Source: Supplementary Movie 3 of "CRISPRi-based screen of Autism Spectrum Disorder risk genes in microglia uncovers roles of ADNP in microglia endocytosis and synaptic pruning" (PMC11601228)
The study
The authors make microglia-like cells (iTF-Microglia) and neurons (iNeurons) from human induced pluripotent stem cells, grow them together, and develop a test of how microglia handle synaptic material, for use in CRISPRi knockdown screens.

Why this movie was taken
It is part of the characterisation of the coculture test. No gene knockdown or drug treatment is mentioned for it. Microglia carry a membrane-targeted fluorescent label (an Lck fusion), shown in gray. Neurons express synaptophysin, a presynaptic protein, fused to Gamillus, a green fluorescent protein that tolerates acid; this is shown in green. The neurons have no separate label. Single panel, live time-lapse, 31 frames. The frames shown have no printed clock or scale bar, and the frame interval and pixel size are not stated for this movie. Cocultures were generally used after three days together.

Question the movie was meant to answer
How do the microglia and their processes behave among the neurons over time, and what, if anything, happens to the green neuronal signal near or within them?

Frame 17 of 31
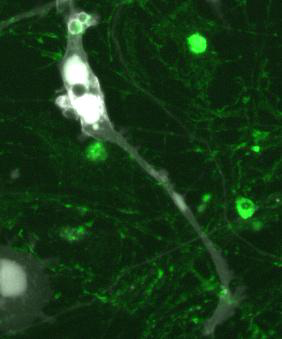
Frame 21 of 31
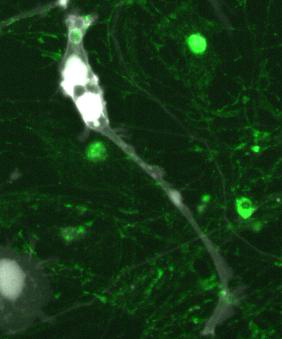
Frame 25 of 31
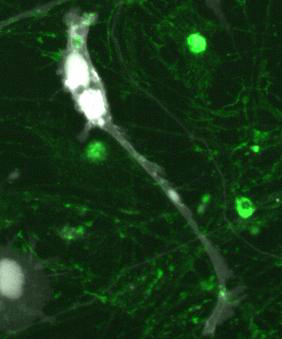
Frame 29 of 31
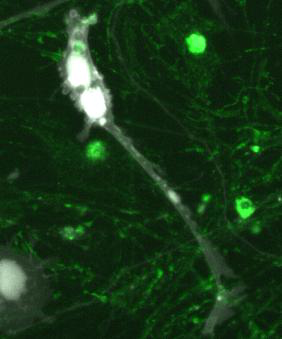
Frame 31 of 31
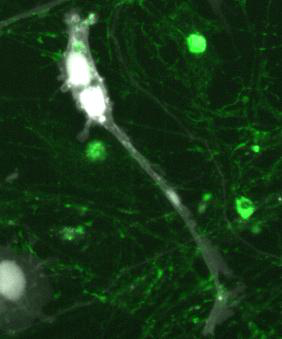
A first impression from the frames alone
The cell switches from broad sheets to small ringed bulges as the large phagosome moves in. Seen: before about frame 18 the cell makes large thin sheets and ruffles (frames 1-4, 8-11, 14-17). The last one condenses into a bright knob (frames 18-20). Afterwards no large sheet returns, and small Lck-ringed bulges appear around the body (frames 22-31). The Gamillus phagosome travels down the neck and both dark vacuoles shrink in the same period. Known: Rac/Arp2/3-driven sheets and Rho/myosin-driven blebs tend to oppose each other, and contractility changes can alter the whole cortex. Inference: the cell may have changed from a sampling state to a contractile state that also helps move and compact internal cargo. Light stress, early injury or preparation to round up could give the same picture. The earlier notes describe the parts but not the shared timing.

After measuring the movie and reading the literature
Microglia stops making sheets, then begins blebbing
In one film, one human microglial cell carrying swallowed neuronal material stopped throwing out broad membrane sheets and, within a couple of minutes, began bubbling small short-lived blebs over its body, while its cargo, already creeping inward, sped up; whether these events are linked was not tested.

What is missing comes first. Nothing here tests cause: there is no actin or myosin reporter, inhibitor, light-dose series or death dye, and the claim rests on one cell and one transition. The only other microglial movie does not repeat it.

The visible core is real. The cell begins with a broad, folding membrane sheet, repeats it in smaller bouts, and makes its last in frames 14-17; that sheet crumples into a bright knob. Sheet-free gaps also occur earlier, so only the length of the final gap is unusual. From about frame 22 the outline becomes knobbly, and small Lck-ringed spheres appear on both flanks, most changed by the next frame, about 25 s by matching Fig 2E. Right-flank roughness rises from about 0.5 to 1.0-1.6 pixels at the lowest threshold; the rise is noisier at the middle one and absent at the highest. Automated counting failed, so the bleb identity leans on the magnified images. Drift, green focus and total label do not explain them.

The shared timing is only partly borne out. The phagosome creeps inward from about frame 12, before the final sheet bout, then travels 2.5 times faster from about frame 19. The left vacuole shrinks from frame 18; the right does not. Sheet loss, shrinkage of one vacuole and fast travel therefore fall close together, with blebbing about four frames later. That speaks for a link, but slow transport had already begun, so a contractile switch did not start it. Whether it helped is untested.

In Movie 2 a vacuole moves inward while sheets and cups continue and the left flank stays smooth, so inward movement does not need this change. Bleb-like rings at a process tip there limit the contrast to the body flank. Green bleaching is stronger in that movie, a weak argument against light dose, because the blebbing cell is far brighter in red. Light stress remains a close rival.

The source paper uses this cell in Fig 2E for cargo trafficking and does not discuss protrusions. Switching between lamellipodia and blebs is established, and Arp2/3 loss alone can cause it in T cells. Transport of branch-tip phagosomes and ion-driven vacuole shrinkage are known. This is a new single-cell example of a known kind. Next: many untreated cells at two light doses with a viability dye, scoring the order of onsets.

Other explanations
(1) Light stress or early injury, about 40%. For: late, generalised, no recovery in the film. Against: Movie 2 mean green falls 43% (32.7 to 18.8) without a left-flank change, and the neighbouring round cell shows no blebs by eye. Neither settles it: this cell is much brighter in Lck-mApple (saturated), bleaching is a rough stand-in for dose, and dose was not tested.
(2) Preparation to round up, detach or die, about 10% (overlaps 1). For: thin sheets go, area falls, body brightens. Against: body stays elongated and the long process attached to frame 31.
(3) Blebs present earlier and revealed by focus or brightening, about 5%. Against: steady green sharpness and total red, smooth earlier edges at the same contrast. For: red sharpness of the process drifts down 16%, early thr 60 roughness is noisy.
(4) Separate processes that happen to overlap (ordinary phagosome transport, osmotic shrinkage of one vacuole, cortical blebbing): about 60% for the timing question, favoured but not shown.
(5) Collapse of the last ruffle (frames 17-18) as a macropinocytic event that triggers the rest, about 10%; closure is not resolved.
Rivals 1-3 concern the cause of blebbing; 4-5 concern the timing, so they do not sum to one.

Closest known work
Nearest, opened: PMC3989058, review: cells switch between lamellipodia and blebs or make both, set by contractility, actin polymerization, adhesion and membrane-cortex attachment. Same: the switch. Left as new: one cargo-laden human iPSC microglia-like cell, and the order of events in it.
PMC7028084 (opened): partial Arp2/3 loss in T cells disrupts lamellipodia and gives transient balloon-like blebs with reduced cortical tension. Same: sheet-to-bleb change in a leukocyte. Differs: knockdown; increased contractility not required.
PMC9674339 (opened): zebrafish microglia carry branch-tip phagosomes to the body. Same: cargo journey. Differs: no bleb passage found.
PMC9203271 (opened): macrophage macropinosomes shrink by ion and water efflux. Same: vacuole shrinkage without squeezing. Differs: no protrusion switch in passages read.
PMC4072770, PMC2561063, PMC11567556: search openings only.

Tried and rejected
Automated bulge count by opening: early frames score as high as late, no rise; edge peaks: weak, few on the right flank. Neither used. Left-flank roughness in the main movie: high early from sheets, no clean rise. thr 90 roughness: no rise. Vacuole area by thresholding (a check merges vacuoles; a check seed leaves the cell): replaced by radial half-depth diameter, with hand-placed starting centres. Movie 2 right-flank roughness: unstable across thresholds. Movie 2 vacuole track: weak in frames 9-11, may change ring there, so only frames 11-24 quoted. Ramp fits gave separate onsets (12, 18, 22), but the phagosome trace has a slow and a fast part that one ramp does not separate; a two-speed fit was not run.

